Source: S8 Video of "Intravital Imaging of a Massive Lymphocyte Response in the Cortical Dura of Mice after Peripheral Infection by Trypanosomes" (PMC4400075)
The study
The authors infect reporter mice with Trypanosoma brucei brucei (strain GVR35, injected into the peritoneum), a model of sleeping sickness, and use a two-photon microscope to film immune cells and parasites in the meninges and superficial brain of anaesthetised mice, through thinned but unopened parietal skull.

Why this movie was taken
It is part of the work on where T cells lie within the meninges and how they move there. The mouse is at 11 days post infection. Red is T cells (fluorescent protein, probably DsRed, under the hCD2 promoter). Blue is extracellular collagen, seen by its second harmonic signal; skull bone also gives this signal. The faint grey is not explained; it may be a blood marker. Single panel, frame width 212 µm. The printed clock (h:min:s) runs from 00:06:04.837 to 00:08:52.104 over 12 frames, about 15 s apart if evenly spaced. Whether each frame is one plane or a projection is not stated.

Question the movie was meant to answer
How, if at all, do the position and shape of individual T cells change over these minutes, and how do they relate to the surrounding collagen?

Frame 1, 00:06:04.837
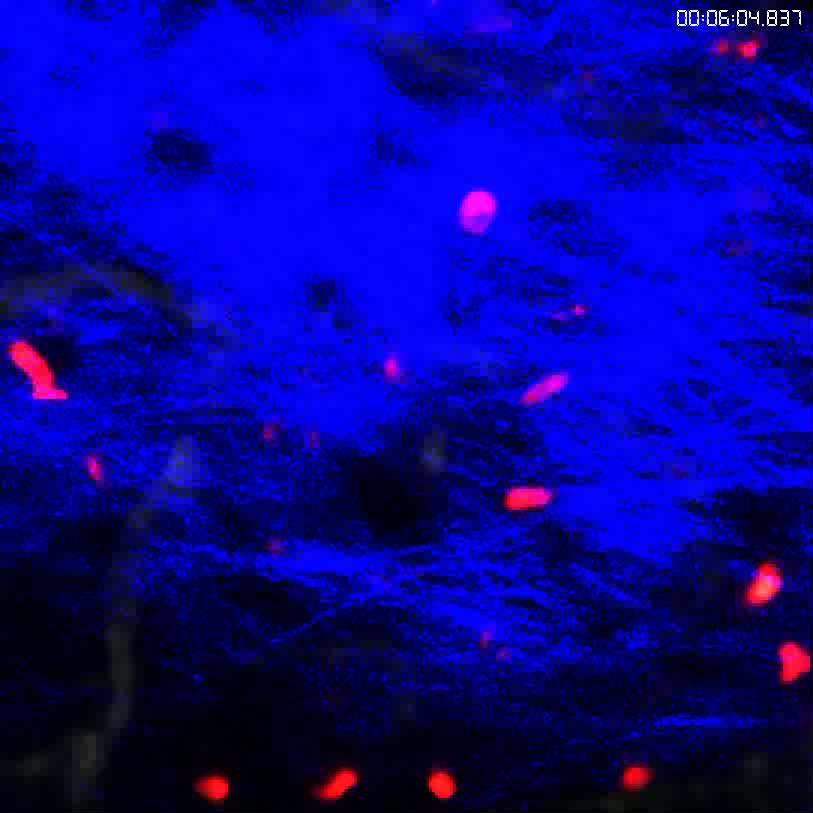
The meninges here hold T cells among the collagen that gives the membranes their strength. The dura is the collagen-rich outer layer, while the arachnoid and pia beneath it are thinner. In other inflamed tissues, T cells crawl by pushing out a leading edge and contracting the rear, so an elongated body often goes with migration and a rounded one with pausing. Collagen can guide or obstruct that crawling. Eleven days into trypanosome infection, the movie asks whether these cells travel, probe in place or stay put, and whether fibres set their course.

At this moment about ten bright T cells lie scattered singly, with no large cluster. Their shapes are mixed: a rounded cell about 10 µm across overlies dense collagen, others are oval, and one near the edge is stretched to about 20 µm with a bent end, so it is probably crawling. Several occupy collagen-poor territory, so T cells are not confined to the dense matrix. Smaller, dim spots may be cells partly out of focus or thin processes, though similar spots in this mouse line have been called of unknown origin (PMC5595162).

Collagen grades from a near-continuous sheet, probably dura with some bone contribution, to separate wavy fibres. The signal is saturated across much of the sheet, so fibres inside it cannot be seen. Overlap does not prove contact, because depth is unknown. The faint tubes that branch and arch across the field are probably blood vessels.

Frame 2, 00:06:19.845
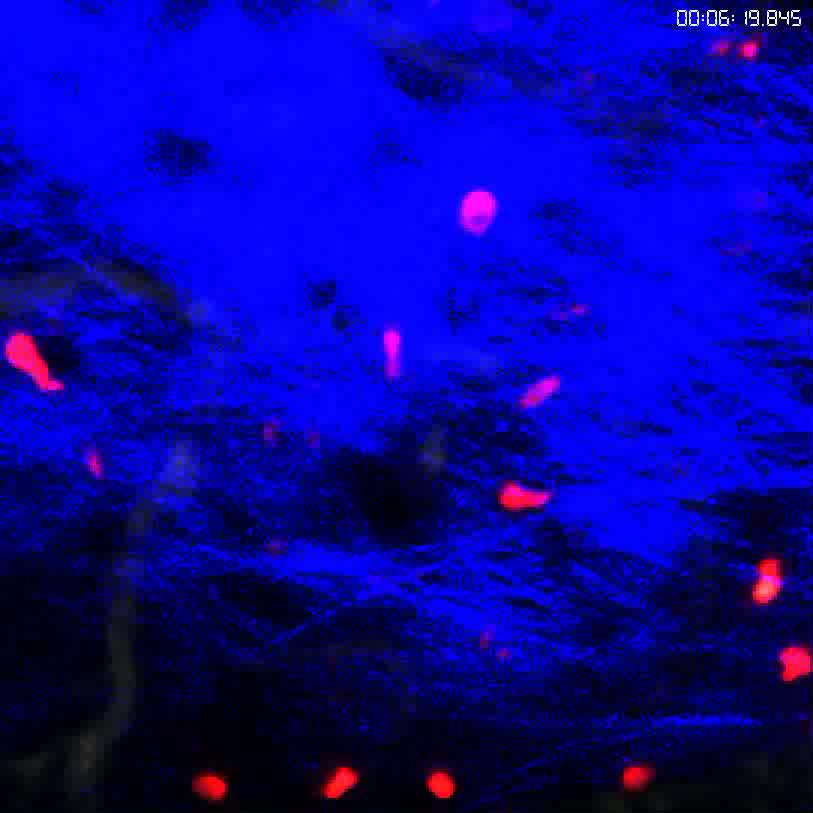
The T cells are behaving as individuals: some reshape and shift within 15 s while others hold still, and the collagen and vessels stay in place, so this is not tissue drift.

The biggest change is in a small cell at the edge of the dense collagen. It lengthens from about 6 to 12 µm, its near end almost fixed and its far end reaching over the dense matrix. It is probably pushing out a protrusion, though a cell rising into the focal plane could look similar.

The bent cell advances about 2 µm toward its broad end while its tail narrows, supporting the earlier guess that it is crawling, with actin probably driving the front and myosin contraction the rear. An oval cell beside the dense collagen pulls in one end by about 2.5 µm while the other gains only about 1 µm, so it shortens, probably by rear contraction. Its neighbour widens at one end and tapers at the other.

The rounded cell over dense collagen stays put, and those in collagen-poor territory shift little, so collagen density alone does not predict motility.

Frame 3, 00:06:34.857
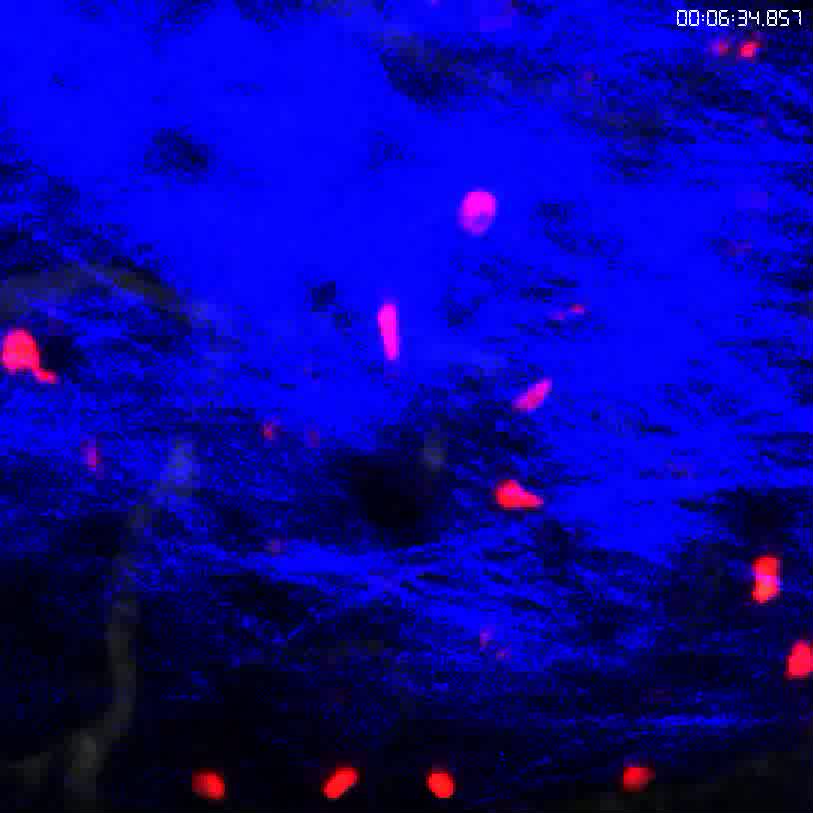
The small T cell at the edge of the dense collagen has moved from reaching to travelling. Its front advances about 7 µm further over the dense matrix, and its rear, nearly fixed before, now follows by about 4 µm. Extension followed by rear release fits an actin-driven front with myosin pulling up the back, and weakens the idea that the cell was merely rising into focus. Its centre covers 5 to 6 µm in 15 s, over 20 µm per minute, where T cells in lymph nodes average somewhat above 10 (PMC4865483). The collagen signal is largely saturated ahead of it, so no fibre could be resolved there and guidance by collagen remains untested.

The bent cell draws in its tail faster than its front advances, so it looks shorter and rounder, probably a contraction phase of crawling. Its broad side now touches the border of the view, so a little of it may be hidden. The two cells beside the dense collagen each creep 1 to 2 µm, one with its broad end leading. The two near the far edge mainly change shape.

The rounded cell and the row in collagen-poor territory barely move, so motility still differs from cell to cell.

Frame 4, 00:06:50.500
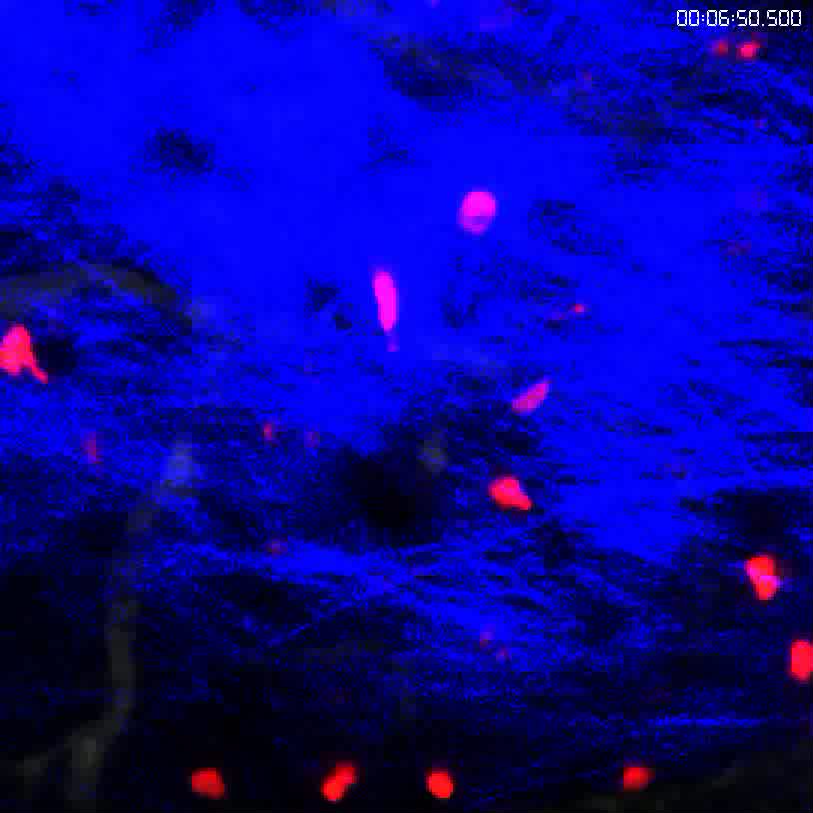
The small T cell over the dense collagen is now in sustained crawling: its front gains another 8 µm or so on nearly the same straight heading, and its body keeps pace at about 30 µm per minute. A thin, dim tail trails behind, probably the uropod or a membrane strand still attached as the rear pulls free. Three successive forward steps make focus change an unlikely explanation. Such a straight, fast run suggests low resistance, perhaps a gap between fibres. The cell set out about 10 µm from one end of a faint vessel segment, but its course leaves that segment at a steep angle and no faint tube runs along it, so a vessel containing the marker is a poor fit. A fibre gap cannot be judged in the saturated collagen signal.

The bent cell moves about 2 µm further toward its broad end and its tail thins again, although part of its body is now cut off by the border of the view. The T cell with a broad front beside the dense collagen also advances about 2 µm while its tail shortens and swings. One near the far edge bulges sideways without travelling, probably probing.

The rounded cell holds still over the same collagen sheet, so that environment alone does not set motility.

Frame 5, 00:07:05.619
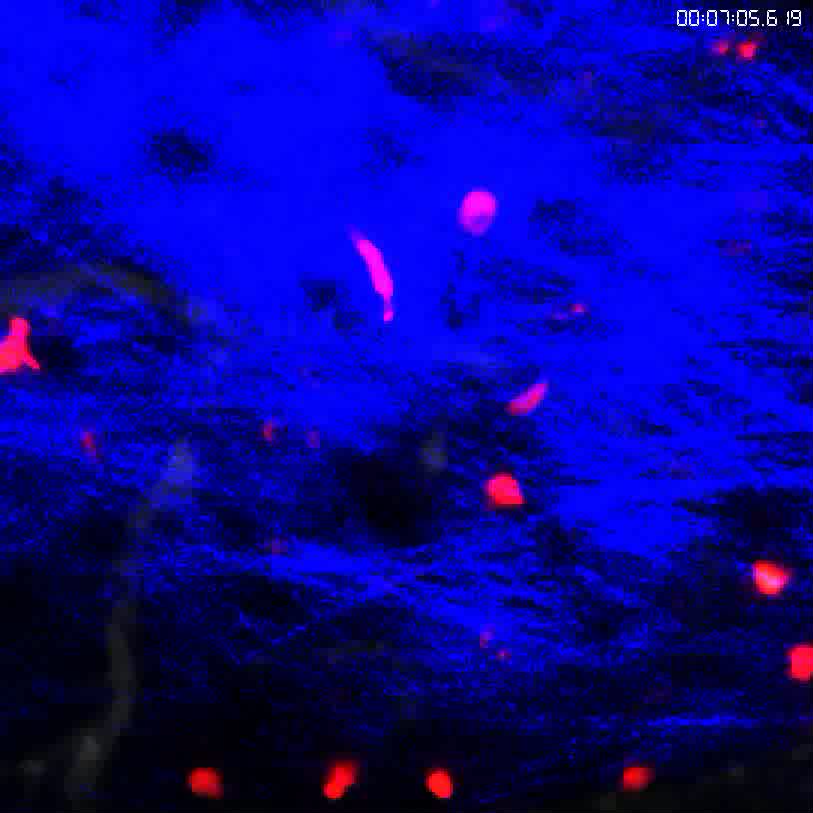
The fast T cell over the dense collagen steers while it keeps crawling. Its front swings some 20 to 30 degrees off the old heading and tapers to a fine tip about 10 to 13 µm ahead, while the body's centre covers 8 to 9 µm, near 34 µm per minute. The rear follows by about 8 µm, so the cell stretches and curves, its back half still lying along the earlier path. The trailing strand has become a narrow neck ending in a small knob, which strengthens the uropod reading. The turn argues against a simple straight channel; a curved gap remains possible, but the collagen signal around the cell is saturated and would hide one.

The broad-fronted cell beside the collagen retracts its tail and compacts while creeping under 2 µm, probably contracting its rear. The cell near the far edge shortens and widens, still reshaping more than travelling. The bent cell keeps a tail but pushes out a narrow lobe toward the nearest vessel, consistent with competing protrusions, although its other side is cut off by the border of the view and its full outline is unknown.

The rounded cell stays parked, only about 30 µm from the runner.

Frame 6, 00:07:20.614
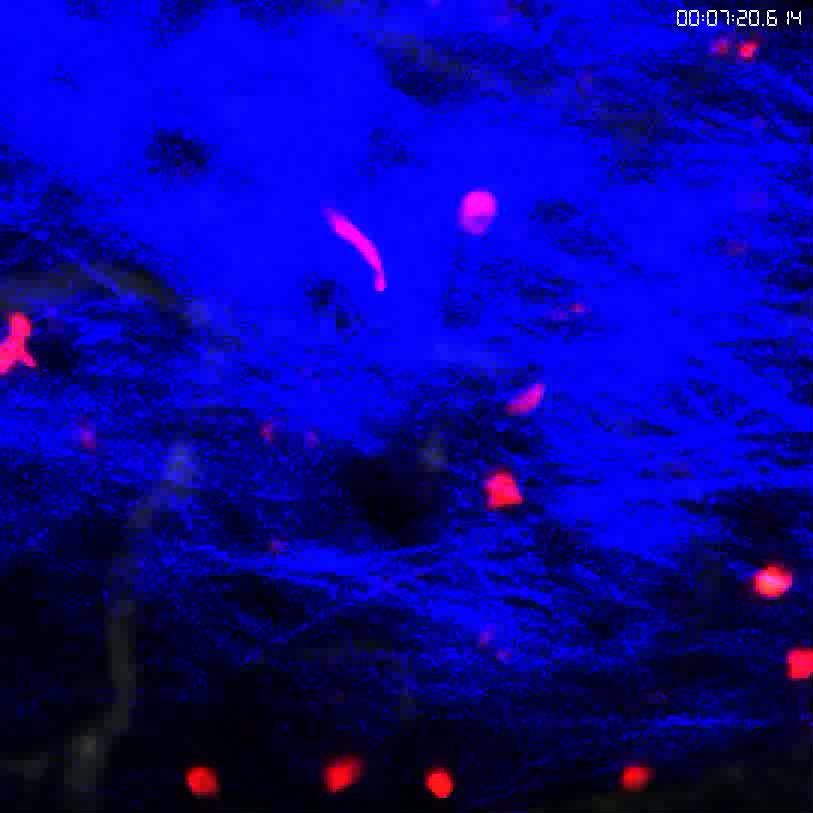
The fast T cell keeps crawling and turning over the dense collagen, and its rear now goes where its front went. The front gains about 9 µm and veers roughly another 15 to 20 degrees, while the rear follows by about 8 µm along the curve the body occupied 15 s earlier. Length stays near 26 µm and speed near 34 µm per minute, so protrusion and rear retraction are closely matched. The knobbed neck has largely smoothed into a tapered end, probably as the uropod was drawn in. Following its own curve fits a curved gap, but a flexible cell behind a steering front would leave the same trace.

Elsewhere, most T cells reshape in place. The broad-fronted cell beside the collagen grows extra corners without its centre moving, consistent with competing protrusions and no dominant front. The bent cell thins at the waist with little visible travel, but one of its rear processes still runs out of view, so its true spread is unknown. One cell in collagen-poor territory becomes active: it shortens into a broader body, shifts about 1.5 µm and begins to dim, perhaps tilting or moving in depth. The rounded cell remains parked.

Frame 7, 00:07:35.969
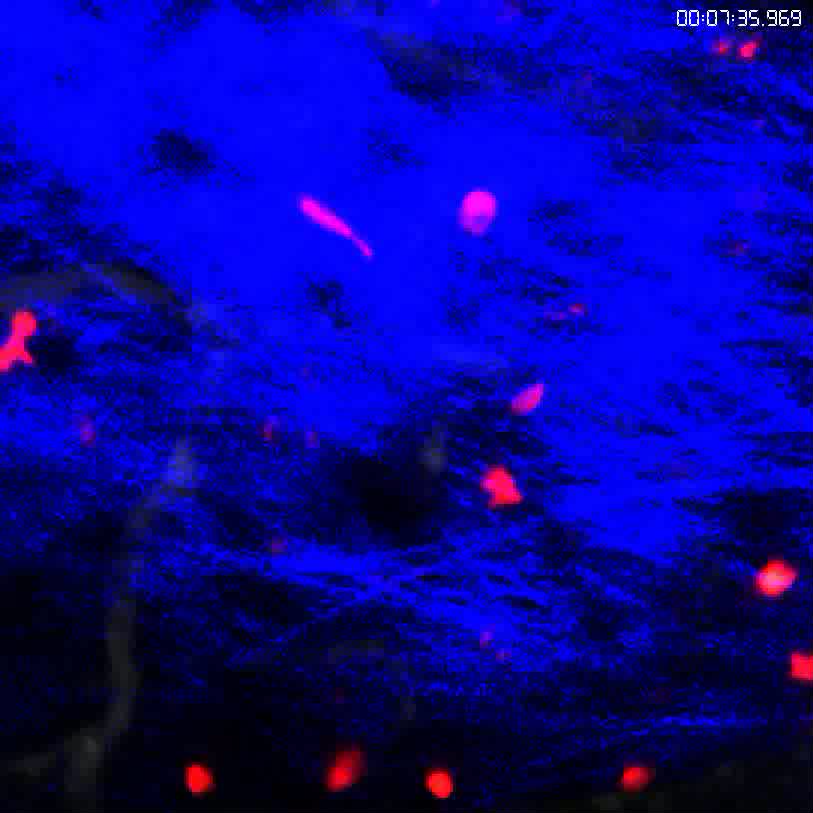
The fast T cell is still crawling, but its shape has shifted: the front is now blunt and broad, and the rear half is drawn out into a thin tail. The front gains about 7 µm and the tail tip about 9 µm, so the cell shortens slightly to about 24 µm while its centre keeps to roughly 35 µm per minute. That probably reflects cell contents moving forward as myosin squeezes the rear. The tail tip lies on the curve the body occupied 15 s earlier, so the cell still follows its own path, without separating a gap from simple steering.

The broad-fronted cell beside the collagen pushes out a lobe and becomes notched. Its oval neighbour draws back the end that had been leading by about 1 µm while its rear stays fixed, so its slow advance has stalled. The bent cell's upper lobe rounds up above a narrow waist, with one rear process still out of view. The active cell in collagen-poor territory extends one side by about 2 µm, shifts 1 µm and dims further, so cells there are not inert. The rounded cell stays parked.

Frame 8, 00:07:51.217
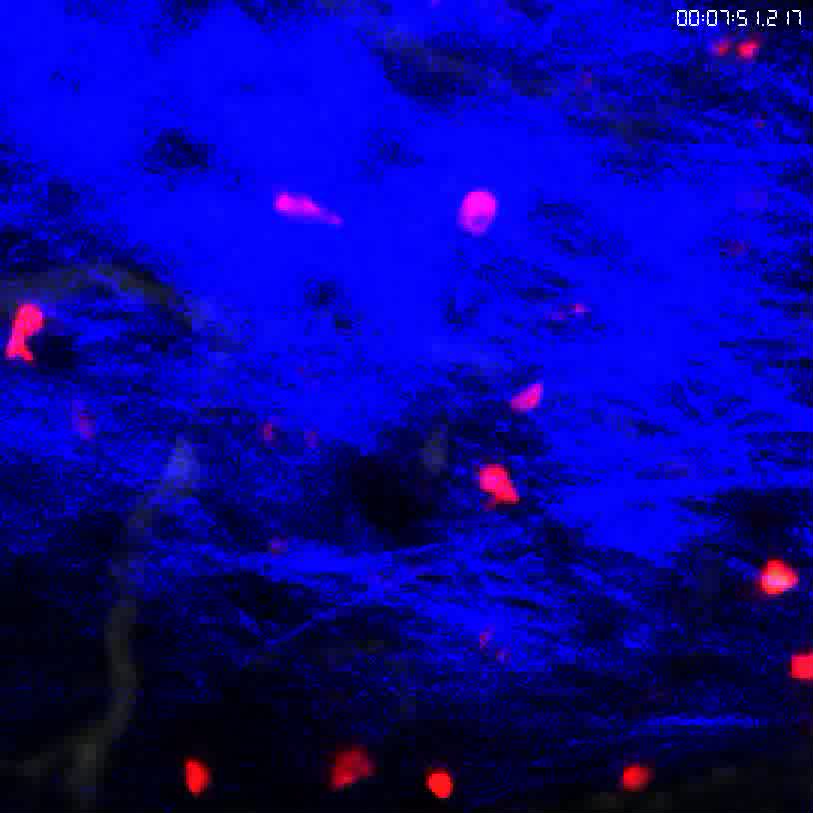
The fast T cell now pulls in its rear faster than it extends its front. The tail tip moves about 12 µm while the front gains only 6 to 7 µm, so the cell shortens from about 24 to 19 µm with its centre still covering roughly 8 µm. This probably completes the rear contraction begun in the previous interval, with stored length being spent to keep speed near 32 µm per minute. Its axis turns about 20 degrees further in the same sense, and its tail again lies where its body was, so a curved gap and free steering remain equally possible.

The bent cell comes wholly back into view as its broad lobe advances 2 to 3 µm and both rear processes follow, so the fork now looks more like a split, trailing rear than the competing protrusions suggested earlier. Its front now overlaps the margin of the nearest probable vessel. The broad-fronted cell loses its notch, regaining one main lobe and a short tail, probably repolarising.

Two cells in collagen-poor territory are changing. One widens, dims and shifts about 2 µm, while another, which has been creeping less than 1 µm per interval, stretches along its direction of travel. The rounded cell stays parked.

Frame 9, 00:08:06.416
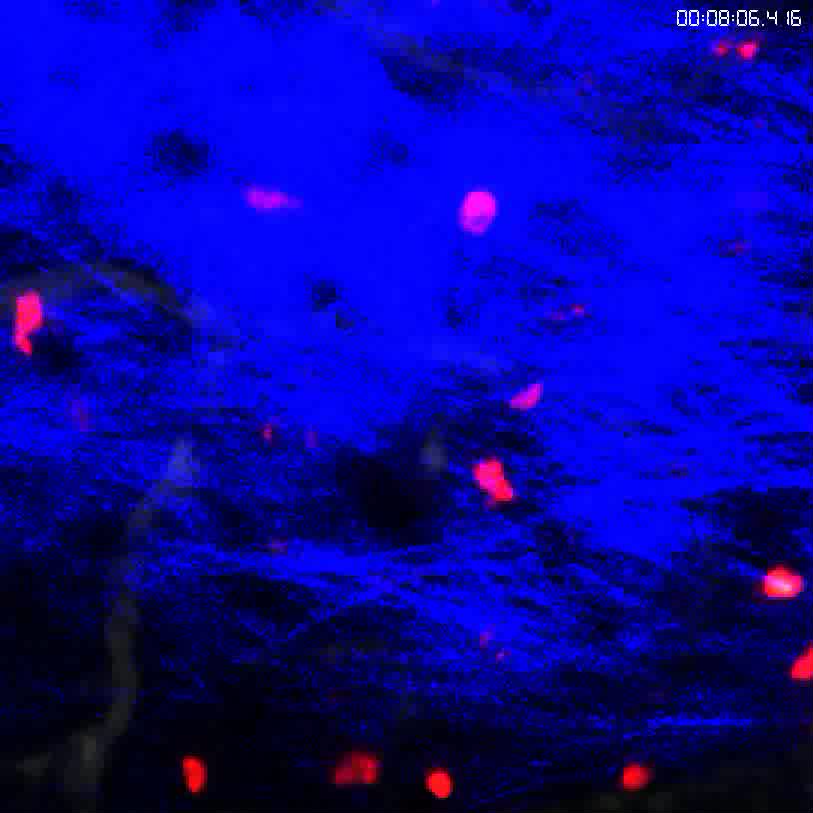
The fast T cell keeps its pace, near 35 µm per minute, but is shorter and clearly dimmer. Its front gains about 8 µm and its tail about 11 µm, taking its length from about 19 to 15 µm. Rear retraction again outpaces extension, yet the fading means the cell is probably also moving out of the focal plane, so part of the shortening may be a thin end dropping out of view. Its heading now changes little, so the long turn is easing.

The bent cell's front advances about 3 µm and its forked rear gathers into one short tail. That supports the split trailing rear: one branch was drawn in while the cell body moved on. About half of the cell now lies over the probable vessel, above, below or against it.

The broad-fronted cell creeps 1 to 2 µm and develops a waist between front and rear lobes, probably local contraction. One T cell near the far edge widens and shifts about 2 µm. The dim, active cell in collagen-poor territory becomes two-lobed as its centre moves about 2 µm, so it is travelling while it reshapes. The rounded cell stays parked.

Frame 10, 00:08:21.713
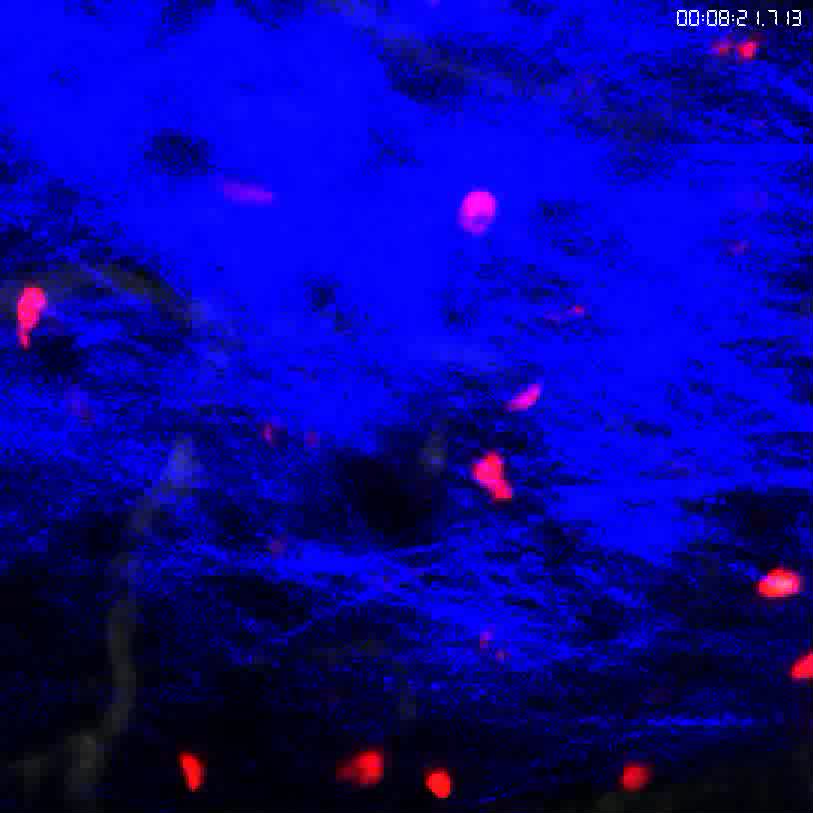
The fast T cell keeps its heading over the dense collagen but covers less ground: its front and tail advance about 6 and 7 µm, so its centre moves near 23 µm per minute, against 32 to 35 before. It is also thinner and dimmer again while its length changes little, so it is probably still leaving the focal plane. Some of its travel may now be in depth, and true slowing cannot be separated from that.

The bent cell is now a teardrop, with a broad front and one tapering tail, and creeps about 2 µm. This completes the gathering of its forked rear. About two thirds of the cell now overlies the probable vessel, although without depth this does not show contact with the wall.

In collagen-poor territory, the two-lobed cell brightens again, enlarges one lobe and thins the other, and shifts about 2 µm toward its broad end, probably polarising to crawl. The broad-fronted cell moves 1 to 2 µm and keeps its waist. The rounded cell remains parked.

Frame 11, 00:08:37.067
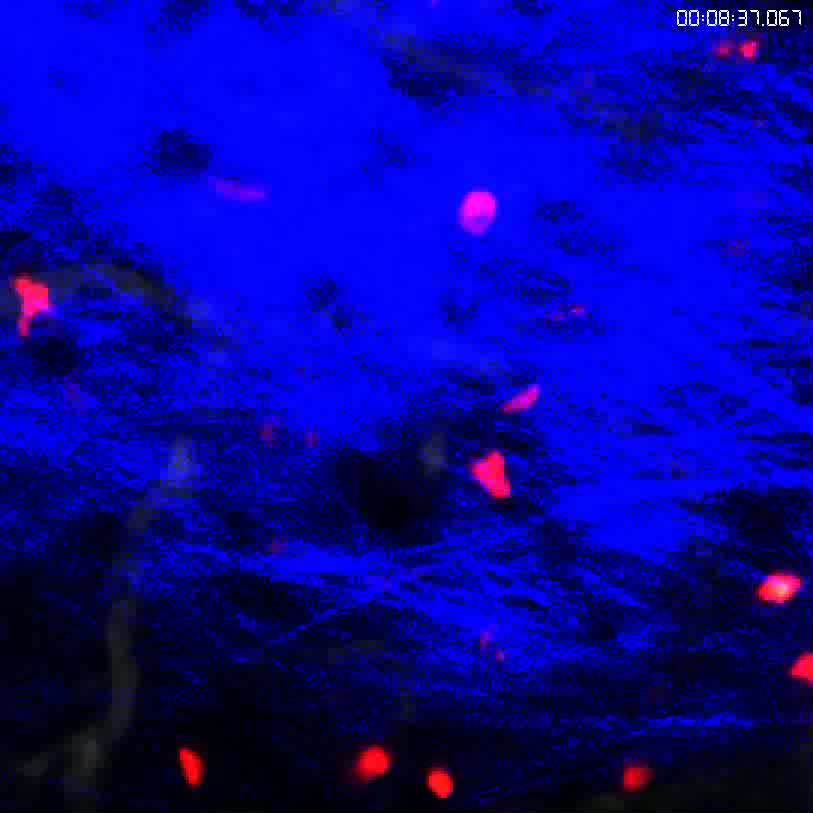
The fast T cell has nearly stopped travelling in view: its front gains about 3 µm and its tail about 2 µm, so its centre covers only 2 to 3 µm, near 10 µm per minute against 23 before. It stays about 14 µm long, thin and dim, with its tip bending slightly to one side. It is probably pausing or meeting resistance, but movement in depth could also shrink the visible displacement.

The bent cell keeps moving as its front reorganises. Its broad end spreads into two corners, one a short new process, while its tail follows by about 3 µm, so protrusions probably compete at the front while the rear keeps contracting. Most of the cell, tail excepted, now overlies the probable vessel.

In collagen-poor territory, the two-lobed cell draws in its thin lobe by about 4 µm, rounds up and shifts 2 to 3 µm toward its broad end. That supports the guess that it was polarising to crawl. The elongated cell in the same row creeps about 1 µm, as before.

The broad-fronted cell loses its waist and becomes wedge-shaped in place. The rounded cell remains parked.

